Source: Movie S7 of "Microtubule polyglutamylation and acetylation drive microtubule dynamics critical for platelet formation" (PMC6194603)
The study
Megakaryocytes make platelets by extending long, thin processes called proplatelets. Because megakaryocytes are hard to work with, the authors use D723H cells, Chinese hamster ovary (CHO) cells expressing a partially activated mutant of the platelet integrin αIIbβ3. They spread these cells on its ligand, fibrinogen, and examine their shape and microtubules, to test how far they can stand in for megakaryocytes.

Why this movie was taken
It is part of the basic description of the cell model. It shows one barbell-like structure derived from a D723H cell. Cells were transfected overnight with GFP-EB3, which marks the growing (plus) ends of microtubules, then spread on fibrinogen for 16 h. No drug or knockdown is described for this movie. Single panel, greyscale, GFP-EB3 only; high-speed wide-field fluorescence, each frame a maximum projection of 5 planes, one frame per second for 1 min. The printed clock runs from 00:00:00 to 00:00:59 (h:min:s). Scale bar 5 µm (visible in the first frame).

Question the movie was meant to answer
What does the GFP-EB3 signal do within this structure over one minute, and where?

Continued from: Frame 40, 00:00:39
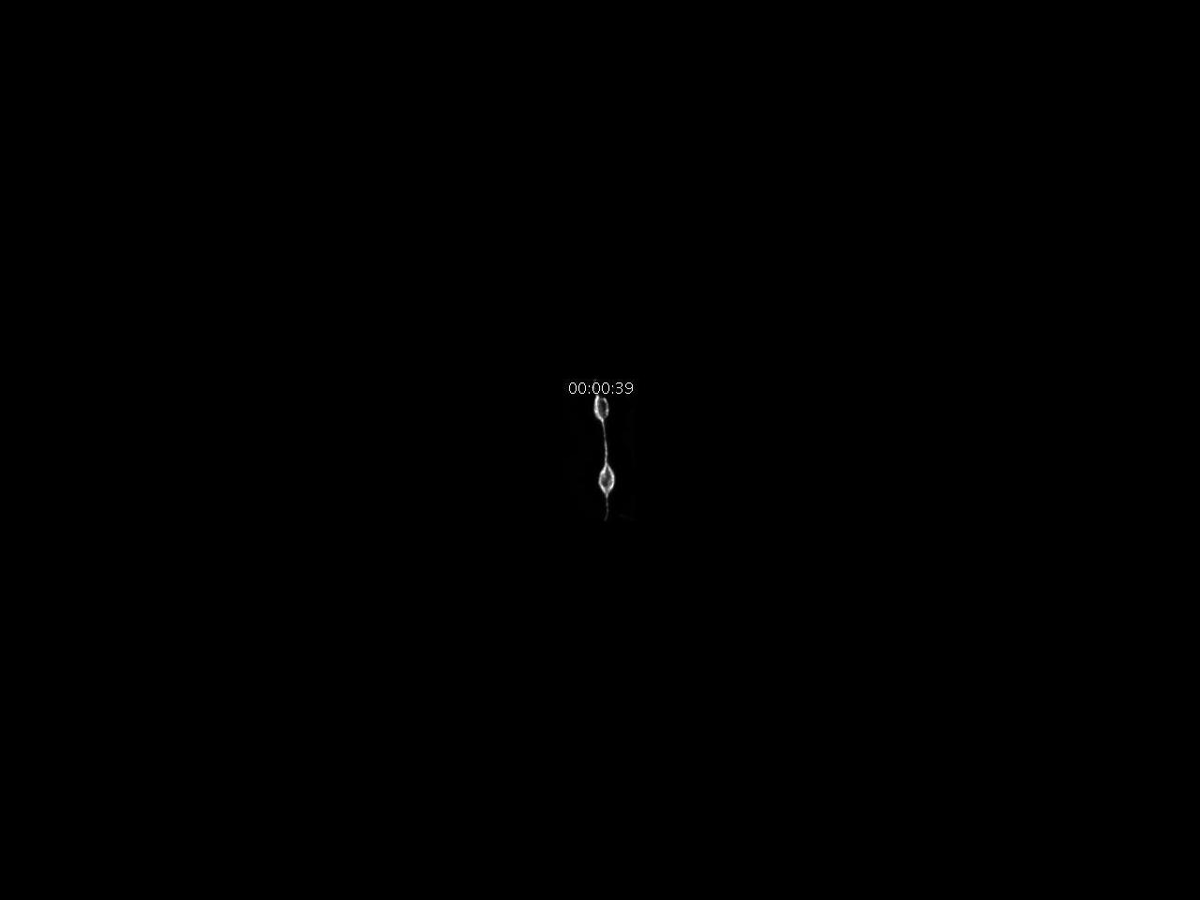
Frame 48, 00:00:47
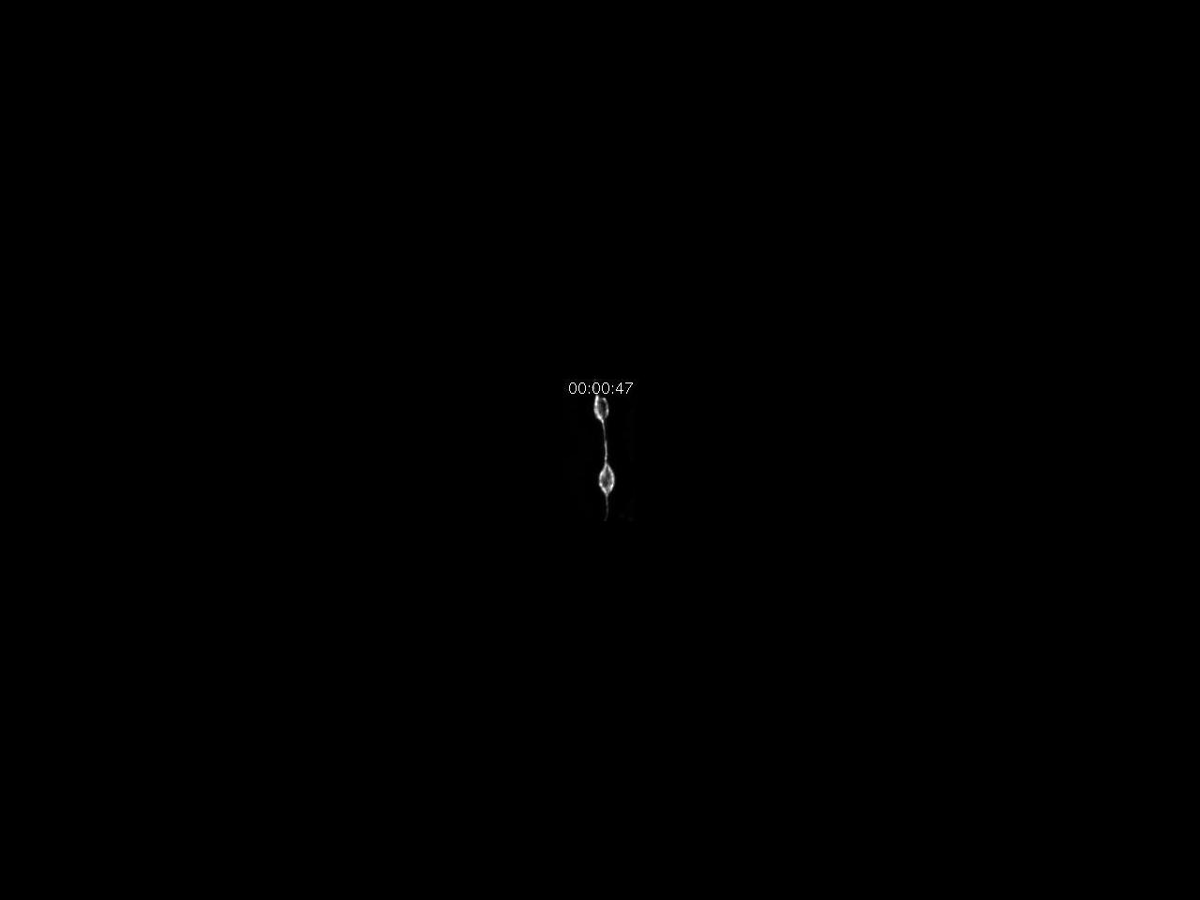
EB3 foci change in both coils and in the shaft, but they do not agree on one direction. In the upper swelling, label at the neck fades at 40–42 s, is compact at the shaft entrance by 43–44 s, then spreads into the adjoining thick rim, and by 47 s its strongest part lies slightly inside the coil. That order would fit caps growing from shaft to swelling, but the shift is only about 0.2 µm, and a separate bead just inside the shaft, visible at 40–46 s, creeps slightly the other way. Sliding or brightening within a standing bundle remains as likely.

In the lower swelling, the shoulder beside the shaft loses EB3 while a focus nearer the tail on the same side moves about 0.3–0.4 µm toward the tail at 39–44 s and then fades. At about 0.07 µm per second it matches the interior focus, so it may be a second end growing away from the shaft, though its run is short; another focus then appears behind it at 44–47 s. In the shaft, the focus that had left this swelling is very weak at 40–42 s, then a compact one sharpens about 0.7 µm from the swelling's shaft end, probably the same one. The swellings and shaft keep their length, so this turnover stays within the scaffold.

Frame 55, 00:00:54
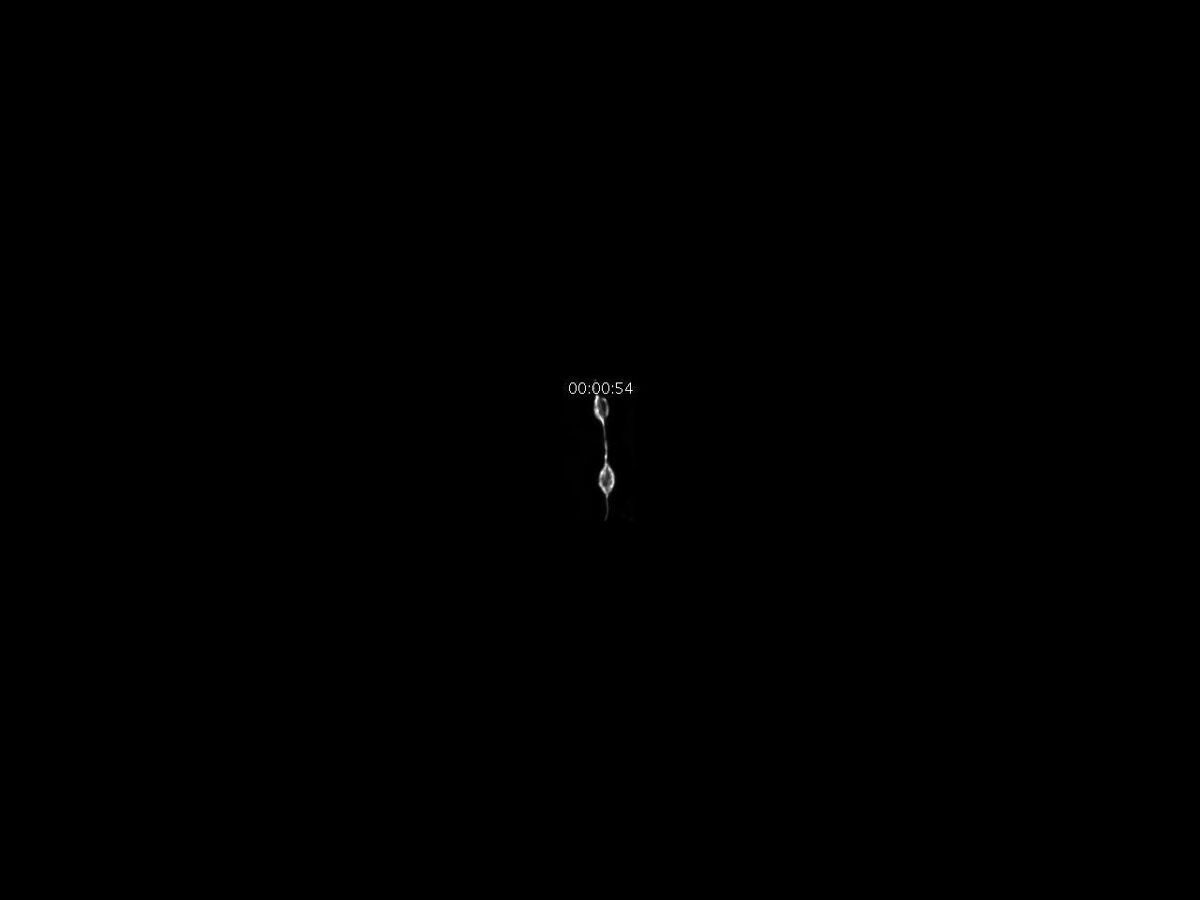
Growing ends probably still cycle through both coils, but my weak hint of shaft-to-swelling growth in the upper one does not develop into a track. EB3 strengthens midway along the thick rim at 49–53 s, beyond the neck. That would suit a cap, yet the spot brightens almost in place. By 54 s the neck and first stretch of shaft are again strongly labelled, so a fluctuating bundle remains equally plausible.

In the shaft, the compact EB3 focus that probably came from the lower swelling sharpens further, now almost 1 µm from that swelling, and moves only about 0.1–0.2 µm. An end growing at the speed of the interior focus would have covered about 0.4 µm, so its earlier creep has nearly stopped; a paused end, an overlap or lattice-bound EB3 is likelier now. In the lower swelling, EB3 gathers briefly inside the shoulder beside the shaft at 53 s, then blurs, which modestly supports repeated growth there. The swellings and shaft keep their length.

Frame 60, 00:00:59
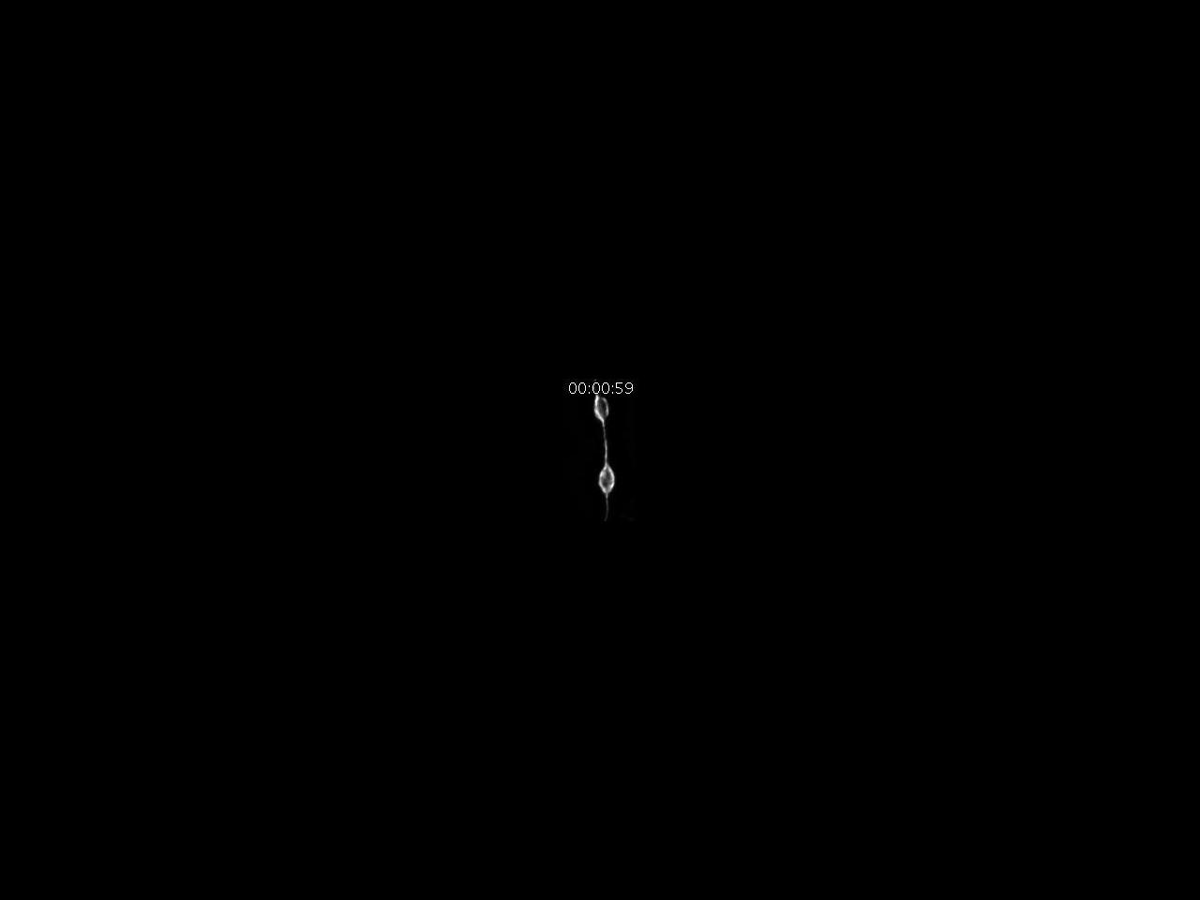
The shaft bundle loses the compact EB3 focus that probably crept out of the lower swelling: it is still sharp at 55 s, dims in place at 56 s and merges into the smoother shaft signal by 57–58 s. Such rapid loss makes a lasting lattice-bound patch less likely. A cap on a nearly stationary end may have been lost, though an overlap slipping apart would look similar.

In the upper swelling, EB3 reaches slightly farther into the shaft at 56–57 s, then recedes while the thick rim evens out, again without a track. In the lower coil, label rises and falls at several rim positions, strengthening at the shoulder beside the shaft by 59 s, without a clear path.

Over the minute, EB3 redistributes within seconds along coils and shaft whose shape and length hold. One focus makes a clear run, about 1 µm through the lower swelling at 0.07 µm per second, while others creep slowly: out of each coil into the shaft, and along the lower rim toward the tail. Microtubules probably still grow within this stable scaffold, but the slow shifts could also be sliding, so overall polarity stays unresolved.

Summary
The barbell works as a stable microtubule scaffold whose EB3-labelled parts change within seconds. GFP-EB3 lines the rim of both swellings and runs through the shaft, matching the coils and connecting bundle known from megakaryocyte barbell proplatelets. EB3 binds the caps of growing microtubules, so its rearrangement probably reports polymerisation inside this scaffold.

The best evidence is in the lower swelling, where an EB3 focus runs from near the shaft about 1 µm through the inside of the coil at 6–20 s, at a steady 0.07 µm per second, then fades. A rim focus there moves 0.3–0.4 µm toward the tail at 39–44 s at a similar speed. Slower shifts occur at both necks: the bright stretch at the upper one creeps about 0.4 µm into the shaft at 10–30 s, and a focus leaves the lower swelling at 30 s, probably the same one that nearly stops almost 1 µm along the shaft by 48–55 s and is lost by 57–58 s. Other foci brighten and fade in place. Through 59 s, the shape of both swellings and the shaft length hold, so any growth is balanced by loss or stays internal.

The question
The movie answers this partly. Where is clear: EB3 is concentrated around both coils, continues through the shaft and faintly labels the tail throughout (0, 14, 30, 47 and 59 s). It also redistributes within seconds, most clearly inside and along the lower coil and at both necks. What that means is less certain. The one clear run (6–20 s) supports plus-end growth into the lower swelling; its speed lies within the 0.04–0.2 µm per second reported for platelets, whose microtubules have mixed polarity (PMC11285727). The creep out of the two coils, 0.02–0.04 µm per second, is at or below that range and goes in opposite directions along the shaft; it could be slow growth of mixed polarity, sliding or moving overlaps. In a swelling of another D723H cell from the same study, EB3 forms separate comets running at about 0.15 µm per second. Such comet streams are not visible here, either because growth is slower and sparser or because dense bundles hide the comets. The movie cannot establish polarity.

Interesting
1. The upper coil is lopsided: one rim carries more than twice the EB3 of the other at 1, 14, 30, 47 and 59 s. More microtubules may be bundled there, or more may be growing. The asymmetry is clear but its cause is not. Co-imaging labelled tubulin and calculating the EB3-to-tubulin ratio would separate these.

2. The barbell probably belongs to a longer beaded process. The tail runs out of view below the lower swelling, and faint signal continues beyond the upper one, partly hidden by the clock, to the edge of view. Connection to a cell is unknown. A membrane dye with a wider field, and photobleaching one swelling to test exchange, would show how isolated it is.

3. Probable polymerisation occurs without elongation of the shaft. In megakaryocytes, dynein-driven microtubule sliding contributes to elongation (PMC7589885), so sliding may be inactive, balanced, or confined to the slow creep at the necks. I am confident about the constant shaft length over this minute, but not the mechanism, and the ends of the whole process are not visible. Photoactivated tubulin marks would reveal sliding; acute low-dose nocodazole would test whether the EB3 changes need polymerisation.

